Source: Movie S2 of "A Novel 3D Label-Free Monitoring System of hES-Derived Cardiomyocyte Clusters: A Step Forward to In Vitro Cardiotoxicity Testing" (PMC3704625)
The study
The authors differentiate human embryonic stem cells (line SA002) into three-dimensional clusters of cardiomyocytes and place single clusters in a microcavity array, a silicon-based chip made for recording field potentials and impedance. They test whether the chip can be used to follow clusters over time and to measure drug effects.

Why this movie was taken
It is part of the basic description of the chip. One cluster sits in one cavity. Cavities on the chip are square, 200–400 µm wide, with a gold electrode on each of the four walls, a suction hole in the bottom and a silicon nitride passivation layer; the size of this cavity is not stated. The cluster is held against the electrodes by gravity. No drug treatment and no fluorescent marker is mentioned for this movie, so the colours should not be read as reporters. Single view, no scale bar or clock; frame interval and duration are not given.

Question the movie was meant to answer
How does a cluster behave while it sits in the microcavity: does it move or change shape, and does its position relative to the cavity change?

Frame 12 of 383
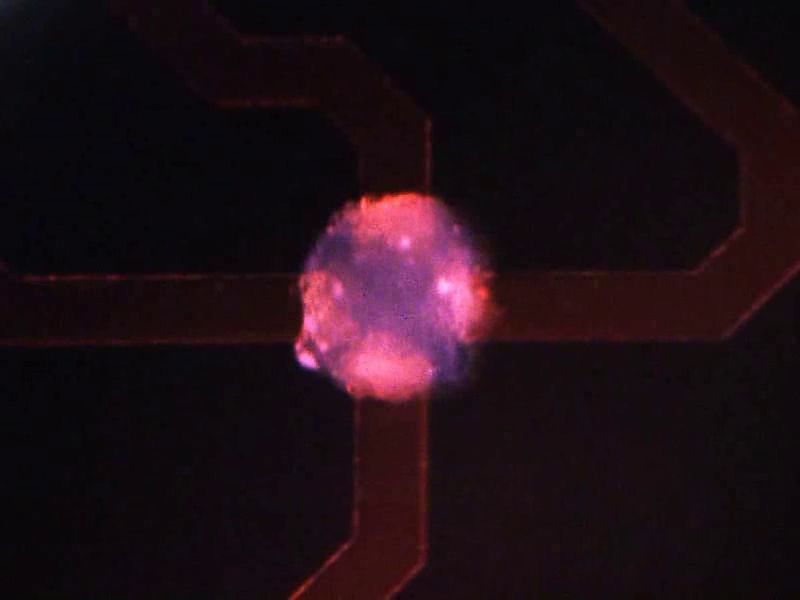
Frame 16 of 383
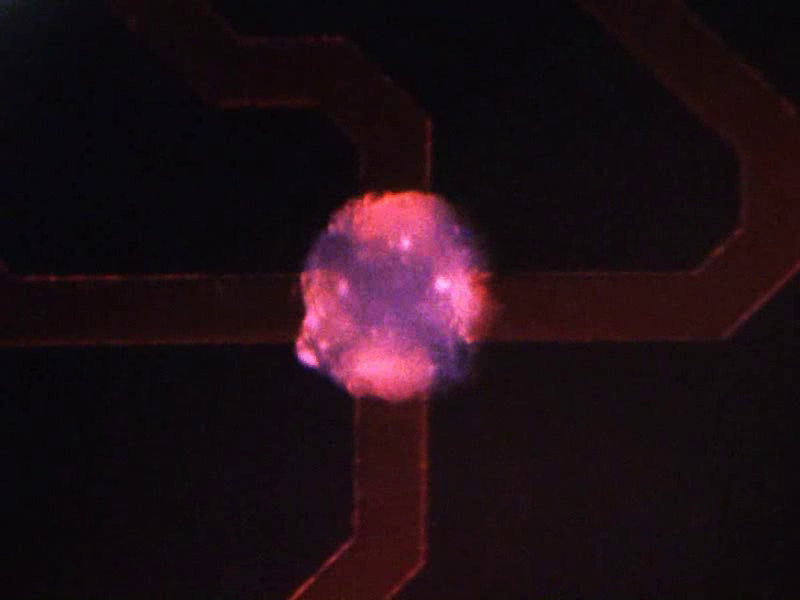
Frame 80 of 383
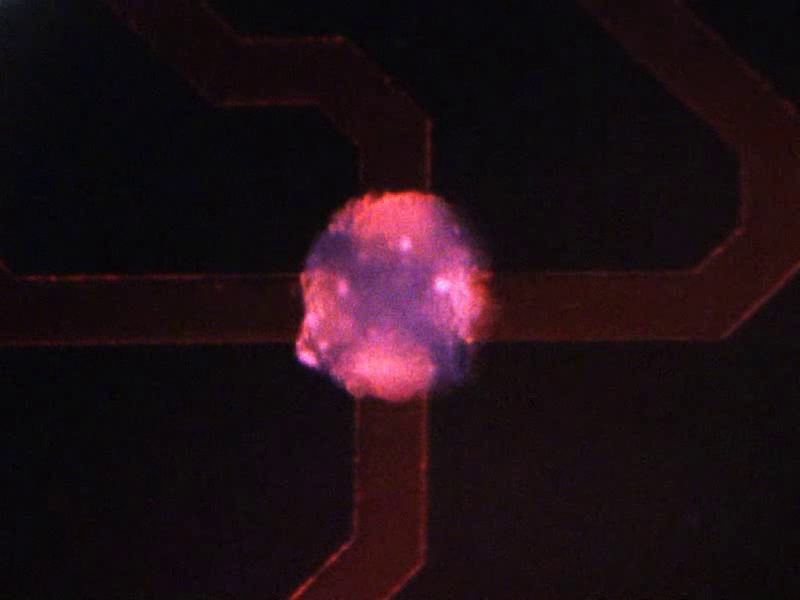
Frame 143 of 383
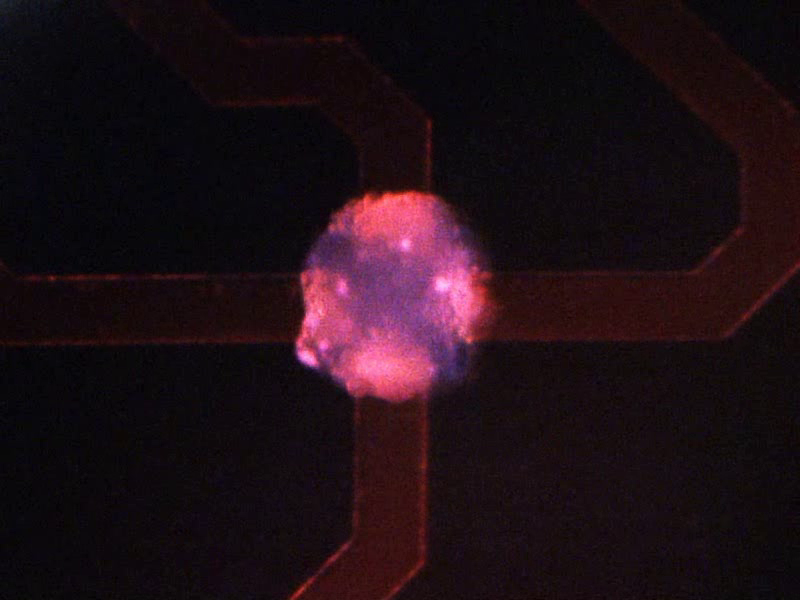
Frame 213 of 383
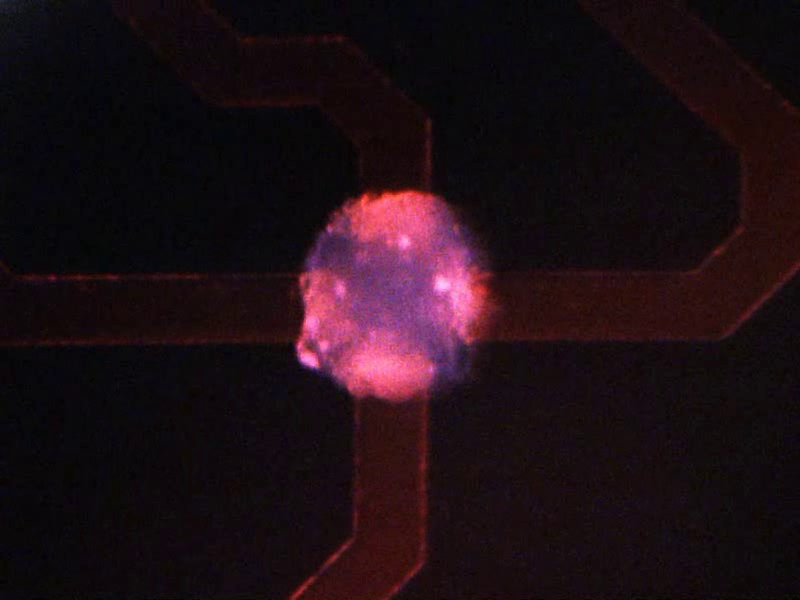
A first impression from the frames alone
The upper strip is squeezed from both ends in every beat, so it may mark a local contractile zone. Seen: in each well-sampled beat the upper spot moves about 1.3% of the diameter outward, while the rim just beyond it is drawn inward by a little under 1%. The two ends converge while the left and right spots move apart. Inference: in projection this strip is the one tracked place that shortens, so muscle may be concentrated there. Its ends also release at different times, the rim about three frames after the start and the spot about seven. The strip could therefore lengthen again from its outer end first. A bulge or tilt of the surface could look the same from above, and the two tracked points are not on exactly one radius.

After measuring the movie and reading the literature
Upper strip shortens most, but not alone
In each usable beat of one human heart-cell cluster, a bright spot and the nearby upper edge move closer together, but the left and right sides also shorten and the edge moves much like the right and bottom sides, so this single top view does not show a special muscle zone.

The tests that would decide the cause, a side view or depth stack, a muscle stain of this same cluster and a second cluster, are not available. What follows is motion seen from above in one cluster.

A loose cluster of human heart cells beats in a chip cavity about every 15-16 frames. The first reader saw a bright upper spot move outward while the rim beyond it moved inward, and proposed a local contractile strip whose outer end relaxes first.

The movements are real. The spot moves 2.47±0.28 px outward and the rim 1.13±0.26 px inward, and their gap closes by 3.59±0.34 px in 15 of 15 usable beats. The chip shows no beat-locked motion.

The inference is not supported. First, the strip is not the only place that shortens. The reader compared spot to rim at the top with spot to spot across the cluster. Compared like for like, the left side shortens 1.83±0.26 px and the right 1.00±0.15 px, each in 15 of 15 beats.

Second, the rim is not pulled in on its own. Four points on the right and bottom move down at the same time (r=0.95), leaving 0.09±0.21 px for the rim; using all eight points leaves -0.17±0.27 px.

Third, the early return of the rim is shared by the right and bottom, so it is not specific to the strip's outer end.

Fourth, synthetic uniform shortening of the same image was recovered cleanly, but the real strip gave a broken, poorly matched profile.

Some measurements go against a simple alternative. The top shortens most in 15 of 15 beats, and the order top, left, right, bottom holds in 14 of 15. The bottom hardly shortens at peak and lengthens later. The left side stays displaced longer than the right and bottom; including it lowers the rim correlation to 0.74 and leaves a late rim residual of -1.05±0.21 px. So the motion is not a rigid slide of the whole cluster, and regional differences in amount and timing are real in projection.

The most likely reading, an inference, is uneven deformation of a curved, unattached surface, in which inner marks spread outward relative to the outline. The marks may be partly optical: three spots lie at nearly equal radii, though a faint neighbour travels with the upper one. Extra muscle at the top is neither shown nor excluded.

The paper measures no motion and its sections show muscle markers widely. View- and depth-dependent contraction of clusters is already described, with a warning about 2D reading (PMC10643565). Movie S1 cannot test this.

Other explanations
(1) More muscle, or stronger contraction, in the upper strip (reader): about 15%. For: top largest in 15/15 beats. Against: left and right also shorten 15/15; rim end has no local downstroke; strip interior lacks a coherent gradient; the paper's sections, of unoriented clusters, show muscle markers widely. No stain of this cluster, so not excluded.
(2) Spots are surface glints or lens images, so the strip is not a material length: about 20%. For: upper, left and right spots lie at radii 53.9, 51.4, 53.0 px. Against: upper spot keeps its width and most brightness (about 88 to 79) and a faint neighbour moves with it. Not settled.
(3) Pure rigid slide or tilt: under 5%. The left and right spots separate by up to 4.9 px and left points keep different time from right points.
(4) Noise, compression, duplicate frames or chip motion: under 2%. Odd and even beats agree at spot and rim, chip beat-locked motion is about zero.

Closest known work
Nearest: PMC10643565 (opened). Optical flow on hiPSC-cardiomyocyte clusters at several angles and depths; contraction size differs with depth and orientation, and 2D measurement of 3D clusters is called ill-posed and possibly misleading. Same: view-dependent, regional beating in clusters. Differs: transmitted light, hydrogel, several views. Left as new here: only the per-beat ranking of four sides in one free cluster in a cavity.
PMC4922542 (passages opened): edge-detection contraction of hESC-cardiomyocyte microtissues on coverslips; edge only.
PMC5618030 (passages opened): moving-pixel tracking shows a beat crossing a cardiac organoid; no strain.
PMC6224482 (search result only): marker-free tracking of contracting hearts.

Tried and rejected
Chip drift: leads still, no beat-locked motion. Duplicate and held frames: excluded; odd and even beats agree at spot and rim. My first claim of a rigid whole-cluster slide: weakened, because it used four right and bottom points; left points do not follow. My first claim that the four-side ranking holds in every beat: corrected to 14 of 15. Dense optical-flow strain map: noisy, spurious vectors outside the cluster, not used. Strip profile checked with synthetic linear and step shortening: method recovers linear shortening; real strip matches neither, and low correlations limit what it can show. Fit of the sub-spot at (410,262) jumped and was discarded. Chip patch in a check was texture-poor and not used; its nominal dy was 0.39±0.44 px. Movie S1 as control: no beating resolved.

